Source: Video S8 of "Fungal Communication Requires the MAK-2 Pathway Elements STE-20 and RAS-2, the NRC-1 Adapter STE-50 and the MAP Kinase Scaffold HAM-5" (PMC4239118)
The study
The authors work with the filamentous fungus Neurospora crassa, whose germinating spores and hyphae signal to each other and fuse. They look for proteins that work with the MAK-2 MAP kinase cascade, using affinity purification with mass spectrometry, yeast two-hybrid tests, deletion mutants and live imaging of fluorescently tagged proteins.

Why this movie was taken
It is part of the basic description of one candidate, the Ste20-related kinase STE-20, in mature hyphae rather than germinating spores. The strain expresses a functional STE-20-GFP fusion; green shows where the tagged protein is. Only the green channel is visible, in a single panel. No treatment is mentioned. Imaging was by spinning disc confocal microscopy with a 63x water objective. The printed clock, apparently minutes and seconds, runs from 0 to about 5 min 10 s over 23 frames, so roughly 14 s apart if evenly spaced (the general methods give 20 s). No scale bar is visible.

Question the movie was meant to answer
Where is STE-20-GFP found in mature hyphae, and does its distribution change over time?

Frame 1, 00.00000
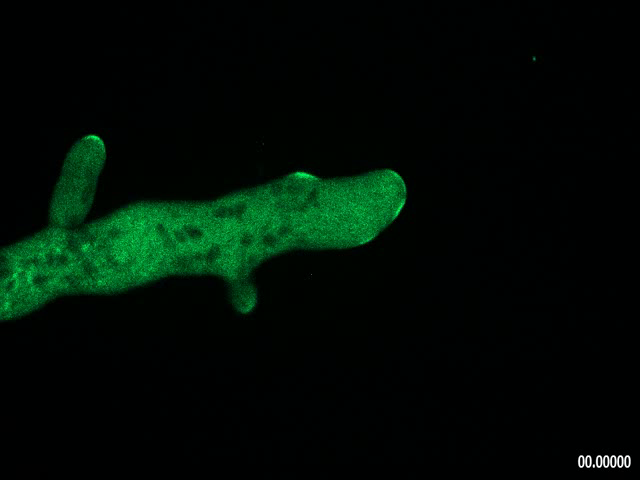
This is a growing Neurospora hypha, a turgid tube that lengthens by delivering wall- and membrane-building vesicles to its apex and starts new tips along its flanks as branches. In fungi generally, Ste20-type (PAK) kinases are recruited to the cortex by the GTPases Cdc42 or Rac, where they can help organise actin and polarity; budding yeast Ste20 also activates the MAP kinase cascade corresponding to MAK-2. The movie asks whether STE-20 marks growth sites in mature hyphae, and whether that pattern is stable or shifts.

At the start, most STE-20-GFP is cytosolic, filling the hypha around dark ovals that are probably nuclei or other organelles excluding the protein. A smaller pool sits at the cortex where the cell is polarised: a thin layer lines the main apex, patchy and strongest on its lower flank, and a crescent caps the longer side branch. Another crescent covers a slight bulge just behind the apex, perhaps an incipient branch, whereas the short branch on the opposite side shows only a faint edge, perhaps because its tip is out of focus. The lateral walls between these sites lack enrichment, so this looks like local recruitment rather than general membrane binding. A single frame cannot show whether the tips are growing, and GFP reports location, not kinase activity.

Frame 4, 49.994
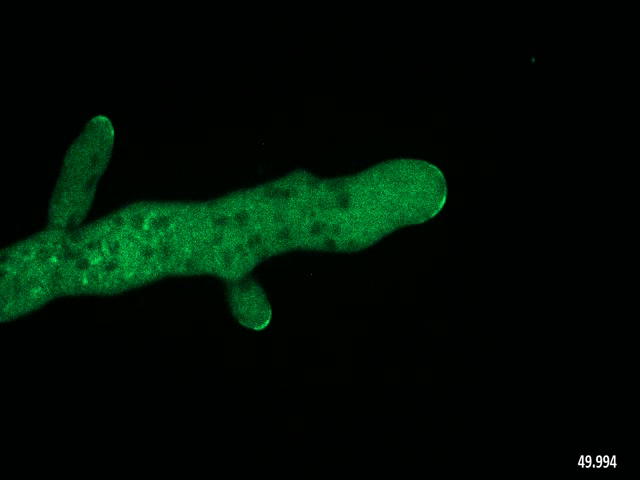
All three established tips are extending, which shows that these STE-20-bearing sites are active growth zones. The main apex advances by more than half its hypha's width in 50 s, and both side branches lengthen. STE-20-GFP is redistributed along the way: by 20 s it has gone from the apex's lower flank, and the remaining layer covers the rounded front that keeps extending, while the old flank is left behind as a shoulder. Probably STE-20 rebinds continually from the cytosol wherever the polarity machinery is active, rather than staying in membrane that ages into lateral wall.

The bulge loses its crescent by 20 s and barely grows, so it may be a paused or abandoned branch. The short branch elongates with little visible cortical STE-20 at 20 and 30 s, then shows a distinct crescent at 50 s. Extension therefore doesn't seem to need a constantly bright cap, although focal drift could hide one. The dark ovals advance too but remain excluded from the apex.

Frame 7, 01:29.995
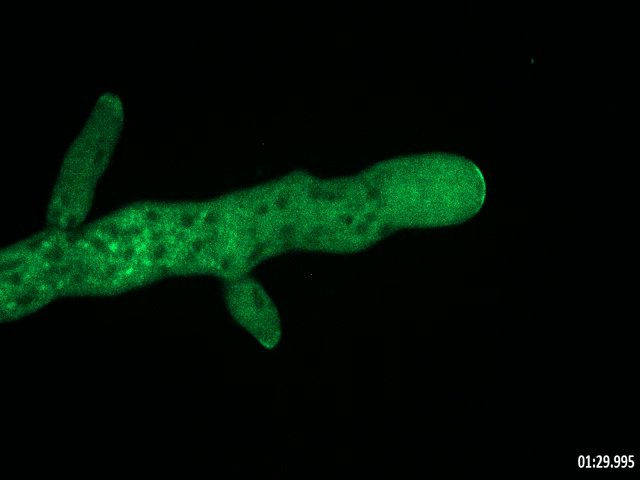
The three tips keep growing while their cortical STE-20 pools change independently, so recruitment appears to be controlled at each tip. The main apex advances steadily by about another half hyphal width, while its STE-20 shifts from a brighter lower arc, through separate upper and lower patches at 60 s, to a layer strongest on the upper front. This probably reflects exchange between cytosol and cortex as polarity activity shifts. Cytosolic signal just beneath the front is slightly reduced, perhaps because the Spitzenkörper, the apical vesicle cluster, displaces it; no marker here tests that.

Both side branches elongate, yet their caps, bright until 60 s, are weaker by 80 s. The short branch's cap shrinks toward its narrowing end, consistent with a smaller polarity zone, though a change in focus could contribute. By 80 s a dark oval, probably a nucleus, lies inside this branch, suggesting that cytoplasm is flowing into it. The bulge remains inactive and without a crescent, fitting a stalled site.

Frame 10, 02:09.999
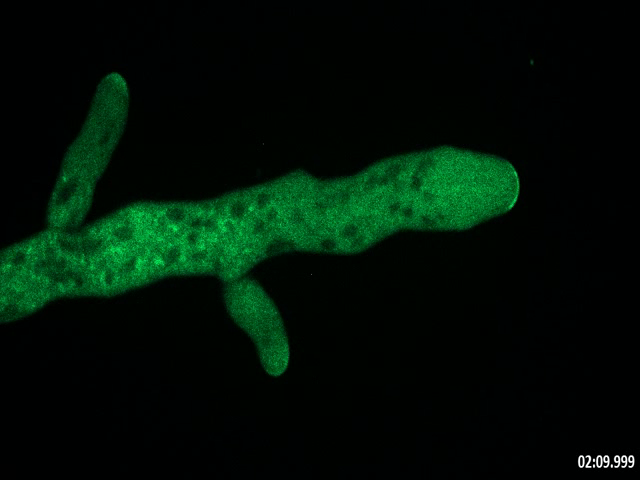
The main tip is narrowing its growth zone while it keeps extending, by a little under half a hyphal width in 40 s. Its broad dome tapers to a smaller front and leaves shoulders on both sides. STE-20 stays on that front and does not label the shoulders, which strengthens the case that it follows active expansion. Its layer remains unsettled: at 100 s it splits into two patches flanking a weaker centre, at 120 s only a small spot at the middle stands out, and by 130 s it spans the front, brightest on the side of the shorter branch. The split repeats the paired patches seen at 60 s, so an optical section through a ring that sometimes fills in is plausible. Other work in Neurospora tips found RAC in a membrane ring around an apical CDC-42 crescent [PMC3210136]; either could recruit a Ste20-type kinase, but neither is labelled here.

Both branches also lengthen with weak caps. The short branch loses its bright terminal patch after 100 s as its pointed end becomes blunt, perhaps because its polarity zone spread, though a focus change could contribute. The dark ovals keep pace behind the main tip, probably carried by cytoplasmic flow or motors, and still leave the apex clear.

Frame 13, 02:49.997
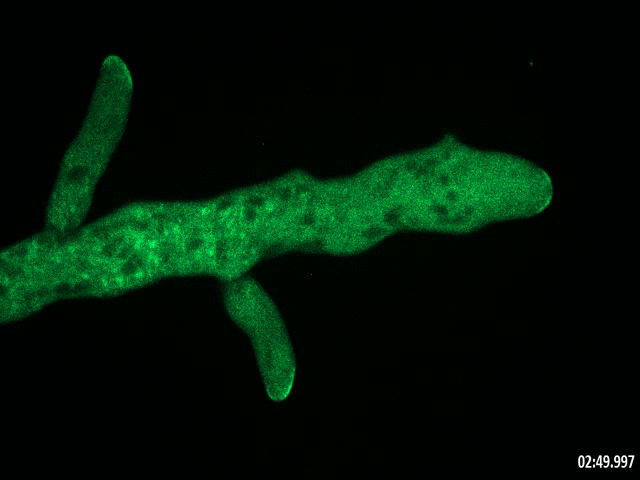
The hypha is starting a new branch just behind its main apex. A low bump on one shoulder at 150 s, with only a faint STE-20 edge, sharpens into a narrow peg by 170 s, so the shoulder I described as left behind is now a site of polarised growth. Probably a second polarity zone has formed there. In other Neurospora work CDC-42 gathers at a branch site at least 1 min before emergence and RAC no more than 20 s before [PMC3210136]; STE-20 shows no comparably clear build-up here. At 150 s the bump's outline is as crisp as the neighbouring wall, so weak labelling then is probably real, but the peg is fainter and blurred by 170 s and could hide a cap.

The main tip still advances about 0.4 hyphal widths. Its STE-20 lies in two patches flanking a weaker centre throughout 150–170 s, though dimmer after 150 s. This persistence favours a ring-like zone.

Both side branches lengthen. The short one regains a bright terminal cap at 150 s, which dims and then extends along one flank by 170 s. By then the longer branch carries two STE-20 patches, one at its tip and a longer one down the flank facing the main apex. Cortical recruitment therefore fluctuates within 10–20 s while growth continues.

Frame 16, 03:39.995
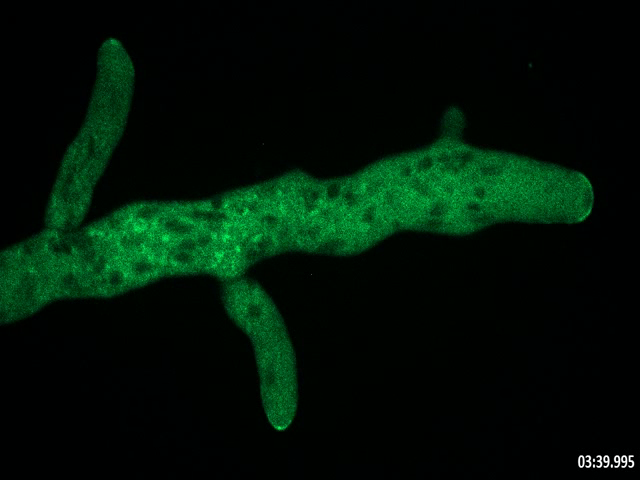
The new branch has committed to tip growth: the peg lengthens steadily into a short tube with a rounded, slightly swollen end. It carries only diffuse STE-20, and no crescent appears, though its blurred outline suggests it lies partly outside the focal plane. Dark ovals lie near its base but none is visible inside, so cytoplasm probably enters before larger organelles do.

The main tip advances about half a hyphal width. STE-20 still marks both flanks around a weaker centre: the patch on the new branch's side is much the brighter at 190–200 s, then the two are nearly equal by 220 s and have moved apart as the front becomes blunter. A ring that widens with the growth zone would explain this.

In both older branches the cap relocates. At 190 s the longer branch is labelled at its tip and along the flank behind it; both patches fade by 200 s, and at 220 s only a small tip patch has returned, leaving the former flank site as an unlabelled shoulder. The tip itself is now displaced to the other side. The shorter branch's cap moves from one flank to the opposite one, then to its very end. This probably reflects polarity machinery wandering and refocusing at each apex. A second dark oval is now visible near the shorter branch's base.

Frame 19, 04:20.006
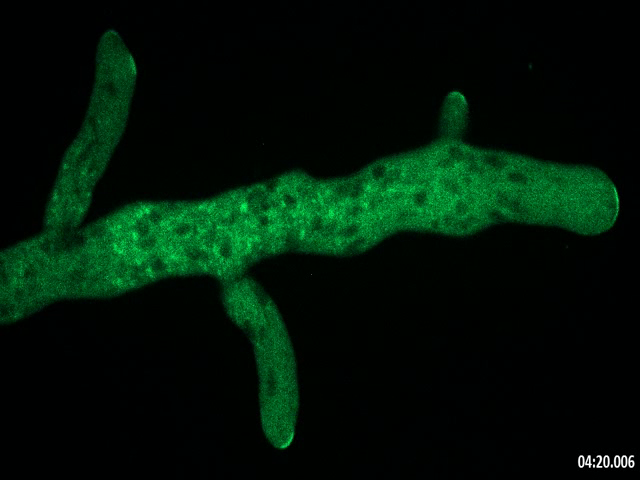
The new branch now carries a distinct apical STE-20 crescent, so STE-20 joins its tip after the tube has formed, or at least becomes detectable then. The crescent is absent through 240 s and clear at 260 s, but the tube brightens and its outline sharpens at the same time, so the tip may have grown into focus. No dark oval has entered it.

The main apex advances about a third of a hyphal width and swells, as if its growth zone had broadened. STE-20 still marks both flanks at 230–240 s, ending with a bright spot on the side away from the new branch. By 260 s it has redistributed into a thin arc over the centre that had been weak, so any ring has filled in or collapsed, and the label covers less than the whole expanding dome.

The longer branch extends least, and STE-20 returns to the shoulder it had vacated. At 230 s both tip and shoulder are labelled; by 260 s the tip has lost its patch and the shoulder is stronger. The shoulder meanwhile pushes outward by a little under a tenth of the branch's width, so its STE-20 again coincides with expanding wall, though much slower than at a tip. Perhaps two polarity sites compete there and divide the growth between them. The shorter branch keeps elongating with its cap biased to one side.

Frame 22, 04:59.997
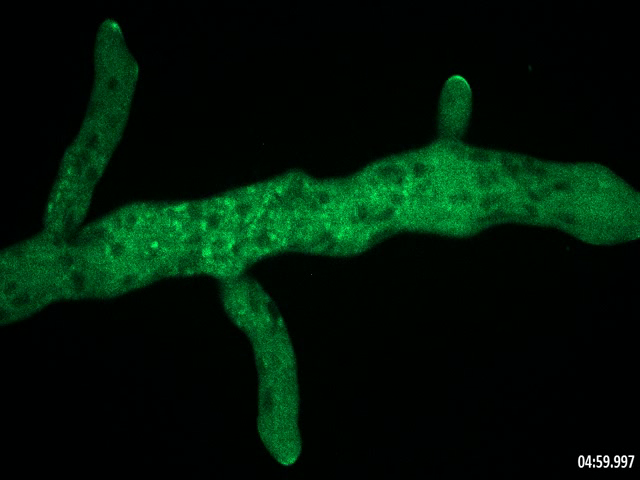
In the longer branch STE-20 has moved back from shoulder to tip. It fades from the shoulder, so that both sites are weak at 270 s, then builds at the narrowing end by 290 s into a small bright patch by 300 s as that end advances. The shoulder bulges slightly further but forms no new tube. This fits the competition I proposed, probably for a limited pool of polarity factors; in budding yeast, several early Cdc42 clusters rapidly give way to one [PMC4728132]. But this branch has swapped sites before, so alternating recruitment with delayed inhibition is as likely, and the tip's lead need not be final.

The new branch keeps elongating. Its crescent weakens at 270 s, returns on one side by 290 s and caps the whole tip by 300 s. Its outline stays fairly sharp throughout, so fluctuating recruitment now explains the signal better than focus alone. Still no dark oval has entered.

The shorter branch broadens its cap across a swelling end by 290 s, then keeps only a small terminal patch. The main apex tapers beyond its swelling, with STE-20 on the narrower front at 290 s, before growing out of view. The old bulge remains inactive.

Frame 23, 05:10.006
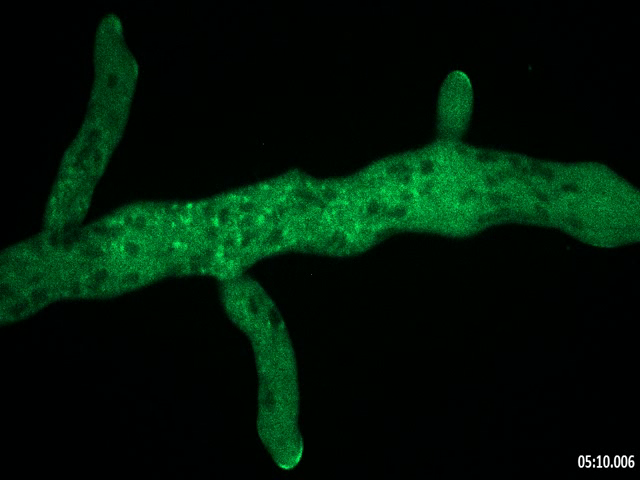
All three branch tips in view advance a little in this last 10 s while STE-20 rearranges differently at each, again pointing to recruitment controlled tip by tip. In the shorter branch, the small terminal patch expands into a bright, one-sided crescent running from the end up one flank. This is probably rebinding from the cytosol as the polarity zone shifts or widens. In fission yeast, the related kinase Pak1 replenishes at cell ends from the cytoplasm rather than by sliding along the membrane [PMC11259211]. The longer branch's patch weakens although its tip still moves forward, and the new branch's cap becomes biased to one side. The new branch still contains no dark oval.

The main hypha's contents, ovals included, move forward together by about a tenth of a hyphal width or slightly more, close to the apex's earlier pace, so bulk flow towards the tip probably supplies the growing volume. Behind the new branch, this cytoplasm has brighter STE-20 flecks that are carried along and partly rearrange. They could be protein on internal membranes or simply cytosol squeezed between organelles. The old bulge keeps its size and has no crescent.

Overall, STE-20 is mostly cytosolic, with a small, continually changing cortical pool at growing tips.

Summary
Neurospora hyphae grow by concentrating wall and membrane delivery at polarised tips. Here most STE-20-GFP stays in the cytosol, while a small cortical pool gathers at growing ends, probably by exchange with the cytosol. From 0 to about 290 s the main apex advances roughly three hyphal widths before leaving view, alternately tapering and swelling. Its STE-20 often lies in two flank patches around a weaker centre (60, 100 and 150–240 s), but fills or concentrates at the centre at 120–130 and 260–270 s. Both side branches elongate with caps that fade, return and change sides independently. A lateral bulge carries a crescent at 0 s, loses it by 20 s and does not grow afterwards. A new branch emerges from a shoulder at 150–170 s with little cortical STE-20, becomes a tube by 220 s and shows a crescent by 260 s. In the longer branch, STE-20 marks tip and flank together at 170–190 s, the tip alone at 220 s, both at 230 s, mainly the shoulder at 260 s, and the tip again by 300 s. Dark ovals, probably nuclei, follow the main apex and appear in older branches, but none is visible in the new one.

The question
The movie answers both parts clearly for this hypha. STE-20-GFP is mainly cytosolic, with cortical crescents or patches at the main apex and branch tips (0, 90, 190 and 260 s); most lateral walls lack enrichment. In the companion movie of GFP-RAS-2 a growing apex shows no such bright crescent, so this is not simply how a hyphal edge looks. The distribution changes within 10–20 s: the bulge's crescent vanishes by 20 s, the main tip's paired patches give way to a central arc between 240 and 260 s, and the shorter branch's terminal patch becomes a one-sided crescent between 300 and 310 s. Two things remain only partly answered. A single focal plane could hide or exaggerate caps, especially on the new branch, and location shows neither kinase activity nor whether STE-20 is needed for growth.

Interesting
1. The paired patches resemble a section through a ring, and they move apart as the front widens at 170–220 s. In Neurospora, RAC forms a membrane ring around an apical CDC-42 crescent, and CDC-42 marks branch sites at least 1 min before emergence [PMC3210136]. STE-20 may follow RAC when split and CDC-42 when central. The pattern is clear; its cause is a guess. Two-colour imaging with RAC and CDC-42, in z-stacks, would test it.

2. The new branch emerges before a STE-20 crescent is detectable. STE-20 may stabilise a tip rather than start it. Confidence is low, because the branch comes into focus as the crescent appears. Z-stacks, plus branch counts in a *ste-20* deletion, would test this.

3. STE-20 alternates between tip and shoulder in the longer branch while extension slows and the shoulder creeps outward. Two sites may compete for shared factors, or each may inhibit itself after a delay, as Pak1 does at fission yeast cell ends [PMC11259211]. I am confident of the relocation, less so of the mechanism. Longer recordings and local photoactivation of Rac or Cdc42 at the shoulder would help.

4. Bright cytoplasmic flecks, mostly far behind the apex at 0 s, extend nearly to the new branch's base by 310 s, so their zone broadly keeps pace with the apex as the cytoplasm flows forward. They may be STE-20 on internal membranes, or cytosol between organelles. Free GFP and mitochondrial, vacuolar or endosomal markers would distinguish these.

